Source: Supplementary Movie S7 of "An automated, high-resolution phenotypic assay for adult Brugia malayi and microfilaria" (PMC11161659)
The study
The authors wrote a MATLAB program, BrugiaTracker, that follows the movement and body shape of the thread-like parasitic worm Brugia malayi in vitro, and tested adult worms in three anthelmintic drugs (albendazole, fenbendazole, ivermectin) at several concentrations.

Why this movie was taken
It is an example of adult tracking, here of a single adult male in 100 µM albendazole (nominal; concentrations tested were 30 to 1000 µM). The worm lies in 10 µL of solution under a coverslip, in a circular indentation of a 96-well plate lid, viewed by stereo microscope (8× magnification) without fluorescence. The worm is the dark thread on the bright disc; the area outside the detected well is black. The red outline is the ellipse fitted to the body, used for eccentricity and angular velocity; the blue line is the path of the body's centroid. Recording was at 5 frames per second for 4 min; it is unclear how much of that this file covers or at what playback speed. No scale bar or clock.

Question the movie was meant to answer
How do the worm's position and body shape behave over time in this drug concentration, and can the software follow them?

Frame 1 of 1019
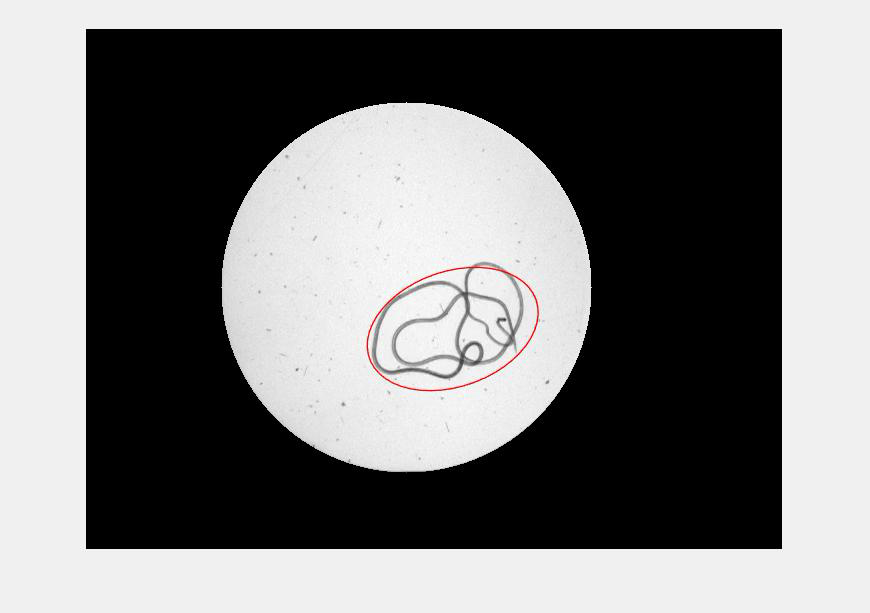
The adult male *Brugia malayi* is a filarial nematode, a lymphatic parasite whose thread-like body works as a pressurised tube. Fluid pressure inside a flexible cuticle opposes longitudinal body-wall muscles; nematodes have no circular body-wall muscle, so motor neurons bend the body by contracting muscle on one side while the other relaxes, with acetylcholine exciting and GABA inhibiting. Known from other work, albendazole binds nematode β-tubulin and blocks microtubule assembly, which should impair transport, secretion and nutrient uptake rather than directly silence the neuromuscular junction. Movement may therefore persist even at 100 µM, and the recording asks how much bending and displacement remain.

At the start, the worm is folded into broad loops that cross repeatedly, with one small tight coil, so different body regions hold very different curvatures. Such uneven bending fits active muscle tone, though a slack or partly paralysed worm could also lie looped in so thin a fluid layer. The two ends lie close together, one finely tapered and the other sharply hooked; the hook is probably the tail, since male *Brugia* tails curl ventrally. The body occupies only part of the well, leaving room to extend or travel. One frame cannot show whether the posture is changing, and no centroid path has yet accumulated.

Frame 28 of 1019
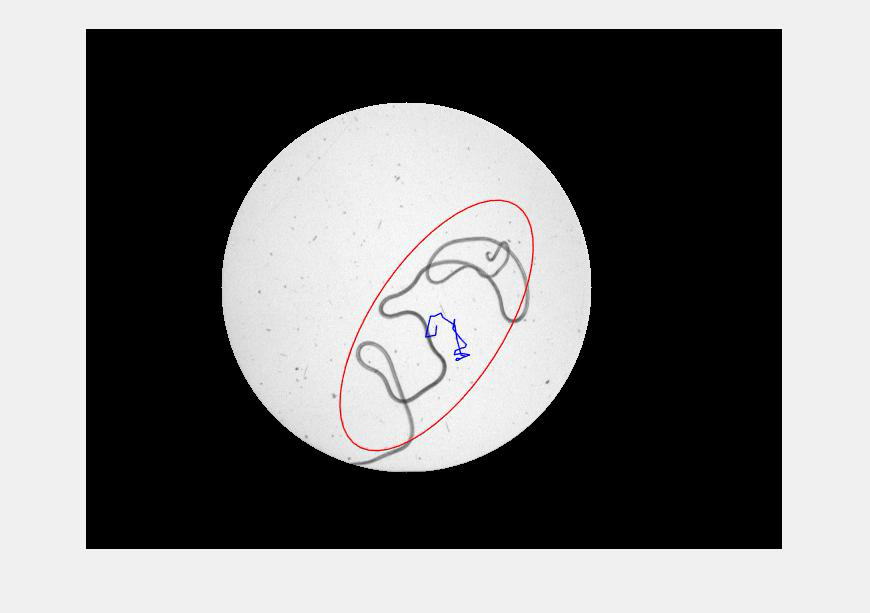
The worm's neuromuscular system is clearly working: it gathers its loops into a compact knot, holds that knot briefly, then throws it open into two lobes joined by a single strand, ending much more stretched out than at the start. This rules out the slack or paralysed worm I left open earlier, because bends of both signs form and disappear along the whole body. Most specks in the well stay put, so fluid flow is an unlikely cause. Excitation and inhibition of opposing muscles therefore still alternate, as expected if albendazole's tubulin block spares fast synaptic signalling, at least this early.

The tapered end probes out of the knot and later reaches the well's edge, where the mask may hide its tip; it is probably the head. The opposite end stays hooked through most postures, supporting a ventrally curled male tail. The centroid doubles back and shifts only modestly, because the bends redistribute body mass more than they propel the worm, probably for lack of traction.

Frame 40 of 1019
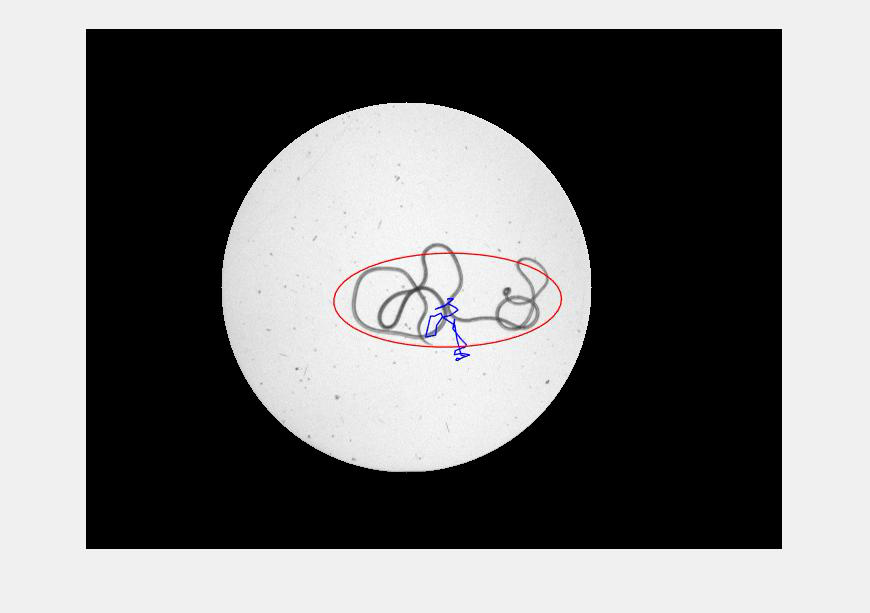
The worm pulls its tapered, probably anterior end back from the well's edge and folds the stretched body into overlapping loops, then spreads again into two looped regions joined by one strand. Coiling and extension thus keep alternating, so the motor circuit can still reverse a bend soon after making it, and this interval shows no sign of drug paralysis.

Control looks regional. The front and middle are refolded repeatedly, while the hooked end closes from an open hook into a tight curl and stays curled as the body next to it coils and shifts. That probably reflects sustained ventral muscle contraction in the male tail, although a curl turned toward the viewer would also look denser.

The fitted ellipse becomes nearly round, then elongates along a new axis, yet the centroid stays near its earlier track. Much of the apparent turning therefore comes from loops being rearranged rather than the whole worm rotating or travelling, so a small displacement here does not mean weak muscle activity.

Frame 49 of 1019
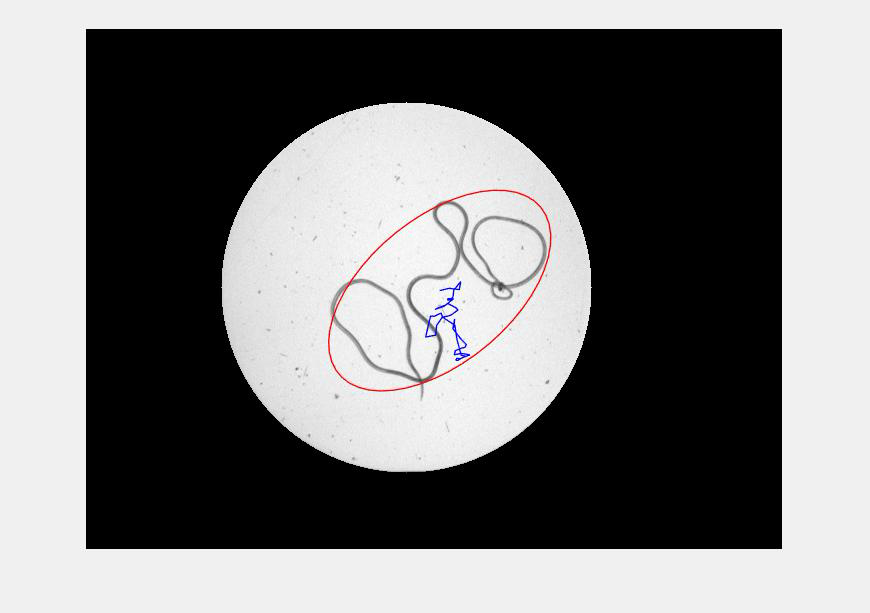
The worm runs another gather-and-open cycle: it first draws its loops into a more overlapping bundle, then throws most of them open. The opening takes only the last few frames, under a second if each frame is one recorded at 5 per second. Releasing so many folds this fast probably combines relaxation of the contracted side, active contraction opposite it and elastic recoil of the pressurised cuticle.

The middle of the body unfolds from a dense cluster into gentle S-bends linking two broad loops, so neighbouring regions hold opposite bends at once. The tapered end sweeps out of the bundle in a curve, then projects as a short tip where the body crosses itself. The male tail loosens to a shallower hook and ends in a small, tight coil, so its curl is adjustable rather than locked.

The centroid again moves little. Vigour has not visibly declined, but without an untreated worm, a mild albendazole effect cannot be excluded.

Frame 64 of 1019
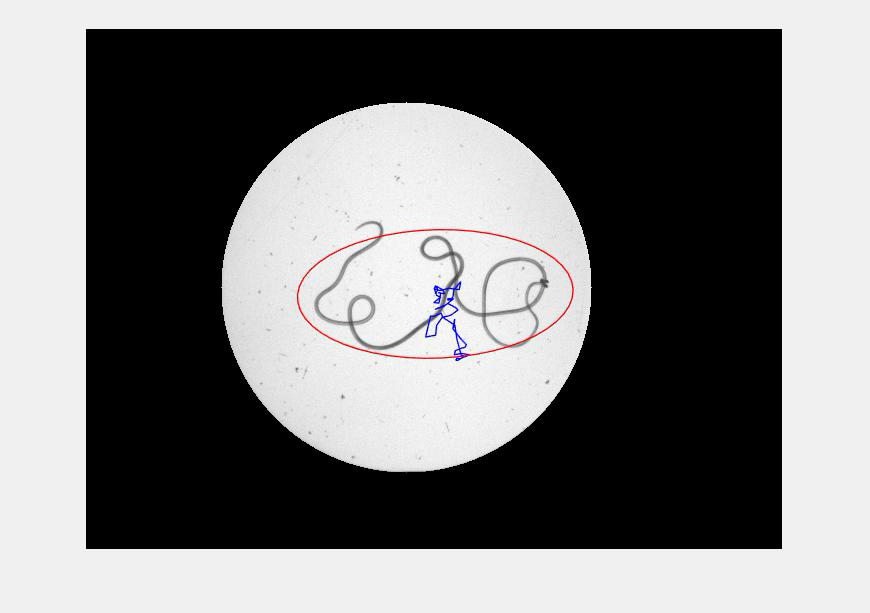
The worm now works its two halves differently: the front half is thrown through a rapid series of bends while the rear stays gathered in one region of the well. The tapered end reaches out toward the well's edge, with small loops forming behind it, then sweeps across to the opposite side of the body, folds back underneath and unrolls outward again, all in about three seconds if each frame is one recorded at 5 per second. This probably reflects stronger or more variable motor drive anteriorly, resembling searching.

The rear keeps a broad loop that reshapes more modestly, and its tip remains a tight, dense coil, probably the male tail's ventral curl. The tapered tip also ends hooked here, so a hook alone does not identify the tail; the persistent coil is better evidence.

The ellipse swings and lengthens largely because the front is redeployed, while the centroid retraces its earlier area. Vigour remains high, with no visible paralysis.

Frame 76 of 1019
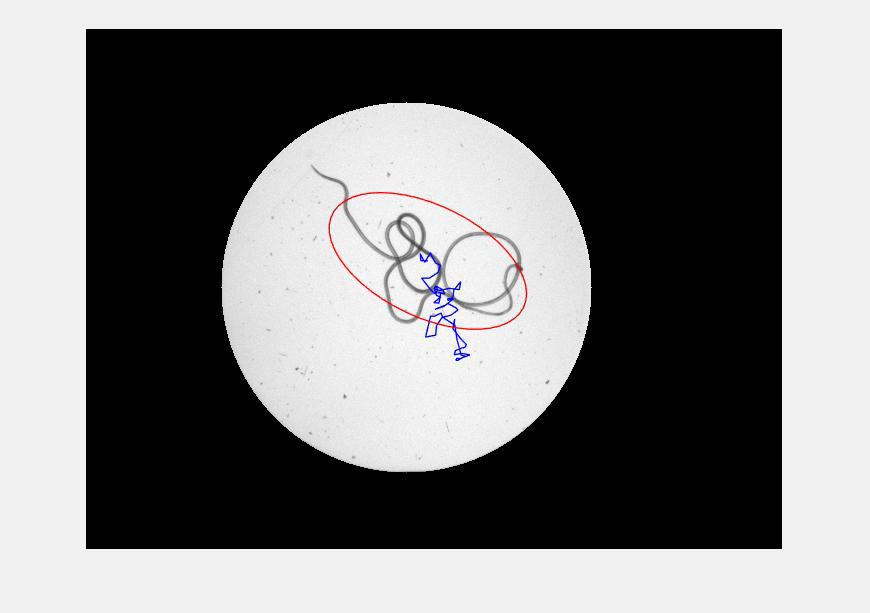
The worm continues to divide the work: its anterior explores while its rear stays nearly anchored. The front first folds into a narrow hairpin beside a ring, then rounds into overlapping loops with the tapered tip turned toward the tail side. The tip is next thrown out the opposite way, beyond the fitted ellipse, while the body behind it tightens into small loops. Extension and coiling thus coexist in adjacent regions, so motor drive must be patterned locally along the nerve cords, and this head probing is poorly captured by the ellipse.

The rear loop changes shape but stays in place, and the dense tail coil repeatedly lies against or across it, loosening partly before compacting again. A male tail curls around the female in mating, so it may be gripping its own body here, though simple overlap would look the same.

The centroid makes a modest excursion beyond its earlier cluster, following the redeployed front. Bending remains vigorous.

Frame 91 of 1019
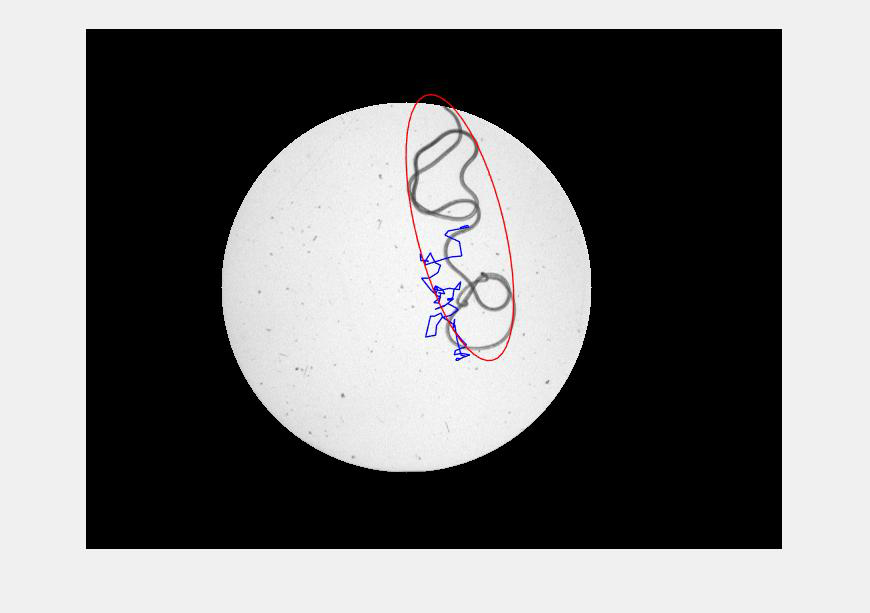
The worm shifts from local head sweeping to a larger redeployment, carrying its front and middle away from the tail region. The tapered anterior first swings to the opposite side with a hooked tip, swings back within two frames, folds in, and reaches out again. A small ring behind it persists through several of these postures, so some bends can be held while neighbouring ones reverse. The body then opens within about three frames, sending the tip to the well's edge, where the mask may hide it, and refolds its front there.

The tail's dense coil stays at a body crossing through most of the sweeps and appears as separate dark beads, as a corkscrewed male tail would seen side-on. This makes self-gripping more plausible but unproven. During the opening it shifts modestly inward with its loop, so the rear is not a fixed anchor.

The centroid moves beyond its earlier path toward that edge, mainly because the front and middle moved. Muscle output remains strong, with no visible paralysis.

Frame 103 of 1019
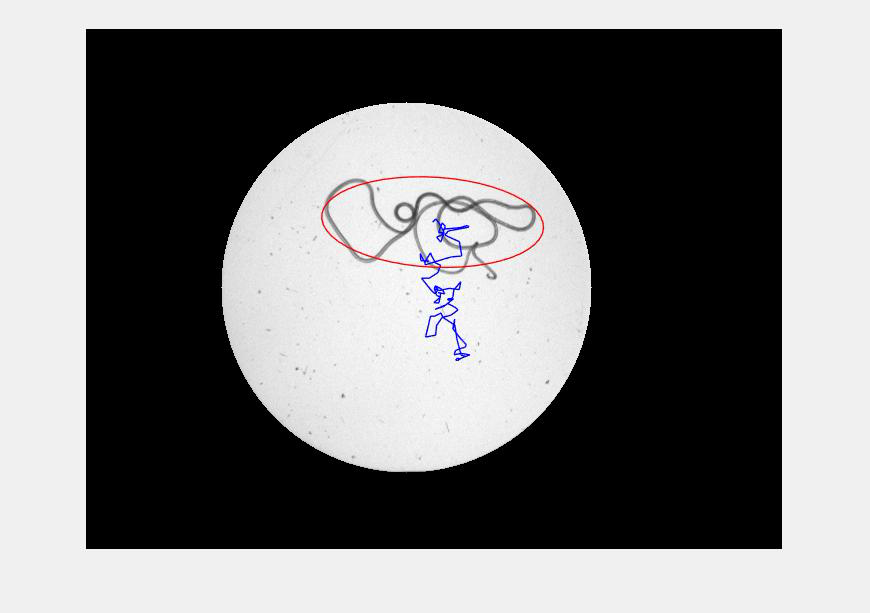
The worm now brings its rear up after its front, so the previous redeployment becomes a real change of position. The rear loops leave their old site and gather beside the front, while the centroid stays near its recent end point because the front also draws back from the well's edge.

The tapered anterior folds back, is flung to the edge again, then sweeps away fast enough to blur. A small tight ring in the body behind it survives as neighbouring parts shift, showing again that the worm can hold one bend while moving others.

The tail comes clear of the body crossing and still winds into a dense coil, then opens into a zigzag and finally a straighter strand with a small hook. This weakens my self-gripping idea: the coil needs nothing to hold and is probably set by the tail's own ventral muscle tone, which can relax within about a second at the recorded rate. There is still no visible paralysis.

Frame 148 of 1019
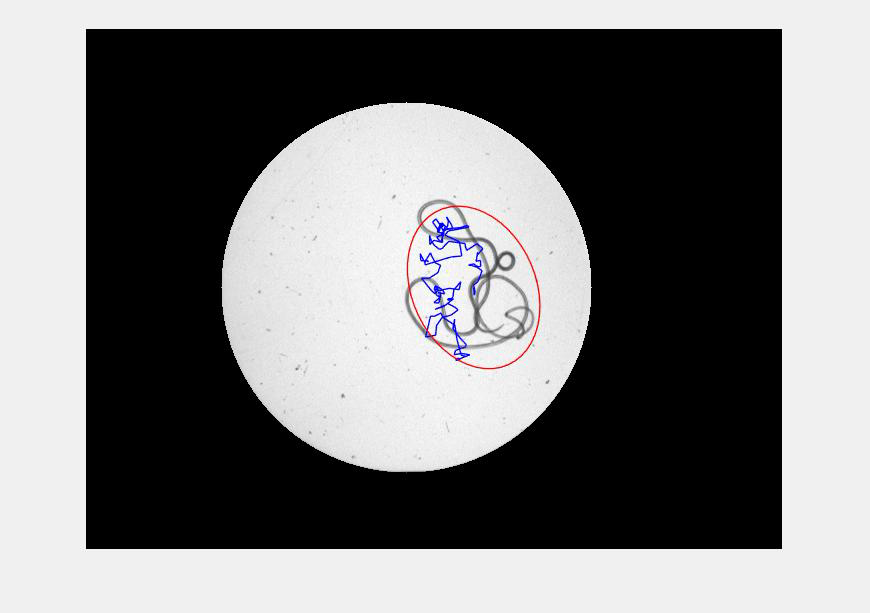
The worm repeats its gather-and-open cycle, and its centroid swings out to a new side, then heads back toward the level where it began. This tempers my earlier "real change of position": the worm relocates, but so far without a sustained heading, as expected if large bends gain only irregular traction. It bundles, spreads, knots tightly, opens into wide loops, then draws in again, within about nine seconds if all frames were kept. Body loops pass under the mask in both expansions, so some centroid displacement may be missed.

A small ring in the body keeps appearing, widening and then tightening to a compact circle. I credited such rings to held muscle contraction, but under a coverslip a crossed loop may also be mechanically trapped until an end slips free, so both may contribute.

The probable tail winds into a spiral with a tight tip, then ends more loosely hooked, so its curl still adjusts. Bending remains vigorous, with no visible paralysis.

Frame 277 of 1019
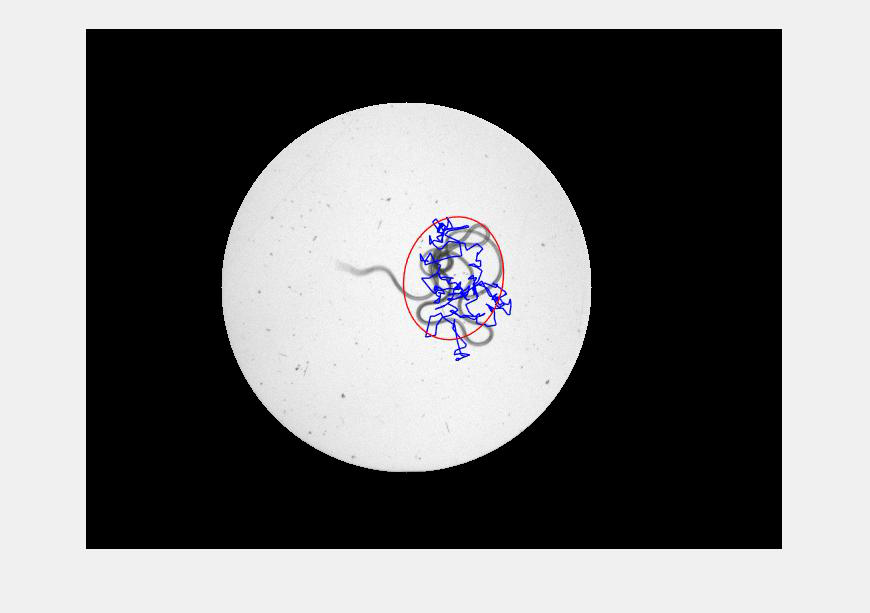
The worm keeps its motor programme running: it bundles against the well's edge, opens to one of its longest postures so far, then packs most of its body into a dense knot. This takes about 26 seconds if all recorded frames were kept. The tapered, probably anterior end stays deployed even as the rest coils, reaching to several sides and carrying alternating S-bends. The final tip is blurred, which suggests it is still sweeping. Head and neck muscles therefore seem to be driven apart from the coiling trunk.

The tail's dense coil is loosened into a small hooked loop as the body stretches, then becomes hard to separate from overlapping loops. A ring sits at the end of a doubled strand midway, supporting a twisted, mechanically trapped loop alongside muscle tone.

The centroid makes one excursion toward the edge, then tangles back over old ground, so exploration is mostly by the head. The rounded ellipse misses that reach. No paralysis is visible.

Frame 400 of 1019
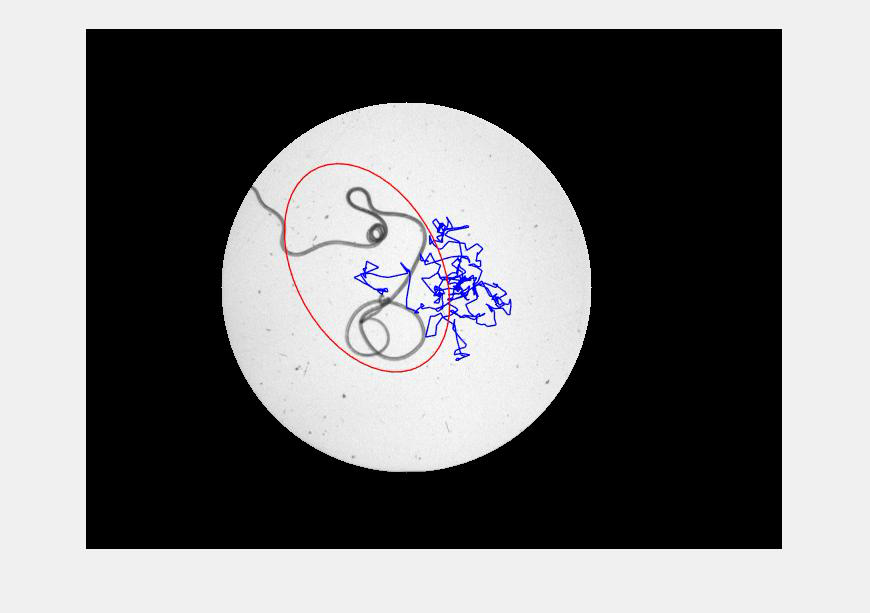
The worm turns from coiling in place to relocating, and its ringed middle goes first. For about the first ten seconds of this roughly 25-second interval (if all frames were kept), the trunk stays bundled over old ground while the tapered, probably anterior end probes to several sides. The middle is then pushed out past old ground while that end still reaches the opposite way; only afterwards does it swing round to the new side, within about a second, and the rear loops shift last. The centroid leaves old ground within about eight seconds. Exploration is therefore not only by the head, and the head need not lead a relocation.

Two tight neighbouring rings are carried along, even where no other strand overlaps them. They then slide together into a compact stack of turns, while a separate bend beside them closes into a teardrop-shaped loop. Trapping by crossing strands looks less likely there; stored twist fits the stacking, perhaps with held contraction.

The probable tail uncurls into a hook, then recoils into dark beads. The front finally reaches the well's edge, where its tip may be masked. Bending remains strong, without visible paralysis.

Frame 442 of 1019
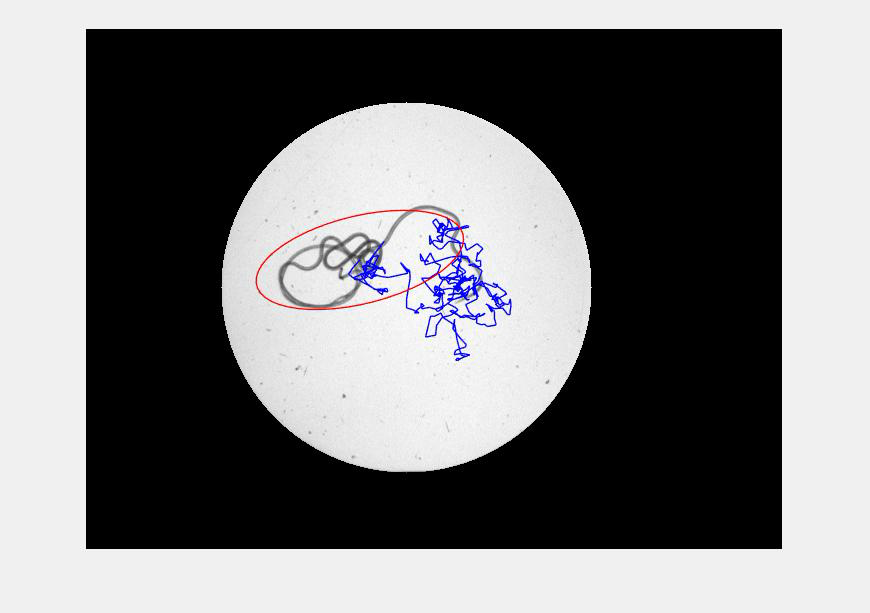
The worm consolidates its move: it withdraws its tapered, probably anterior end from the well's edge and brings the trailing rear up to the rest of the body, in about eight seconds if all frames were kept. The body spreads into two looped regions, then the rear spiral shifts toward the front loops and both pack together. The centroid stays near the recently entered site, so this relocation has outlasted several posture changes.

A hairpin with a small ring persists through most of the refolding while its surroundings change. The ring now lies among doubled strands, so stored twist and mechanical trapping again look as plausible as held contraction. The probable tail opens to a simple hook inside the spiral, then recoils into dense beads, consistent with adjustable ventral tone.

Finally, most of the body braids into tight bends while one strand arcs back over old ground, probably a new anterior reach, although the path overlay obscures its end. Such tight local bending alongside extension again argues against paralysis.

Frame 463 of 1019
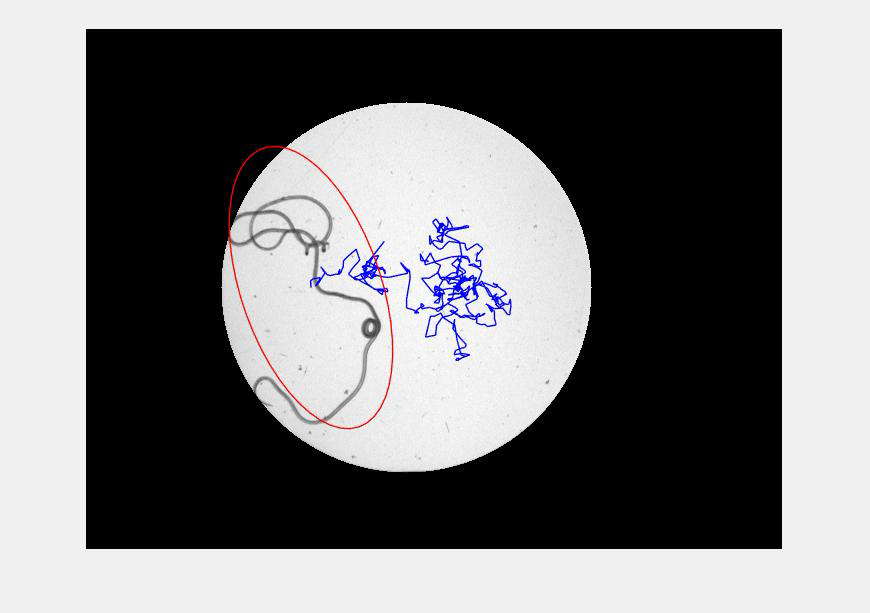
The worm carries its relocation further, within about four seconds if all frames were kept. The strand arcing over old ground first unrolls farther, and its thin free tip comes clear well beyond the fitted ellipse, which shows that it was an anterior reach. It is then pulled in, the body gathers into a bundle and opens along a new axis, and the tapered end emerges on the opposite flank. It extends to the well's edge, folds back toward the body crossing and reaches out again, while the centroid shifts farther from its old cluster. Parts under the mask make that shift approximate.

A dense, double-walled ring, probably the stacked turns seen earlier, persists through the opening and then stays nearly in place as the front swings about it. No other strand crosses it by then, so stored twist or held local contraction again fits better than trapping by neighbouring strands.

The probable tail's dark, beaded coil ends across a body strand at a sharp bend. Gripping is possible, but the tail has coiled when free, so contact alone does not show it. Vigorous reversals still argue against paralysis.

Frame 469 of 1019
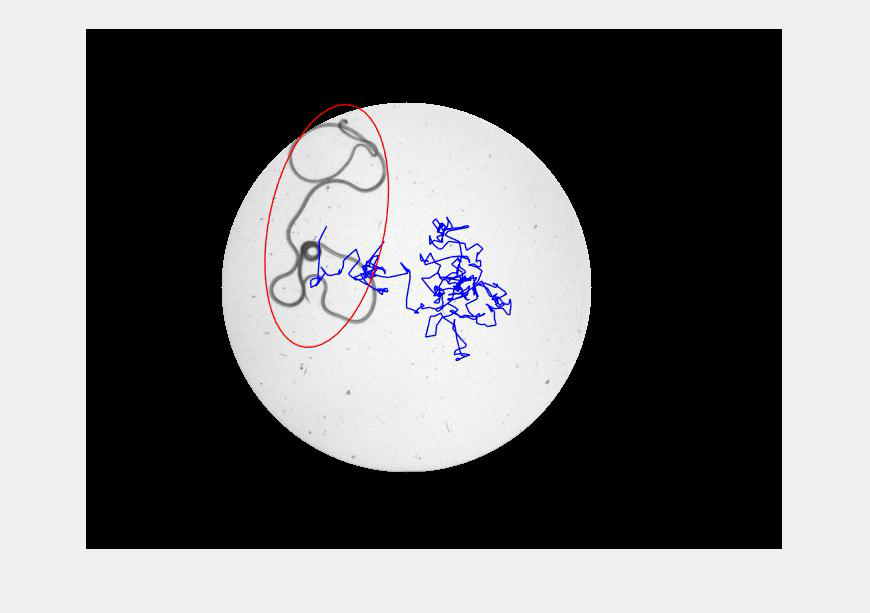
The worm redeploys both ends and shifts its centroid by about a third of the well's radius in just over a second (if all frames were kept), its fastest displacement so far. It pulls its tapered, probably anterior end off the well's edge, swings it back toward the mid-body and folds it into S-bends. Meanwhile the rear leaves its place at the edge and shifts along the well's margin. The two ends thus move together, so coordinated redeployment, not only partly cancelling bends, can carry the body.

The probable tail also comes off the body strand it lay across: its beaded coil unwinds into a nearly straight, doubled-back strand with a small terminal hook. That release weakens the gripping idea again and fits ventral muscle relaxing, though sustained contraction seems to remain at the tip.

The tight ring survives while a new hairpin forms beside it and both ends move, so it is carried with the body; stored twist or held contraction still explains this best. The centroid follows the rear, partly because loops hidden by the mask re-enter view. Rapid bending still argues against paralysis.

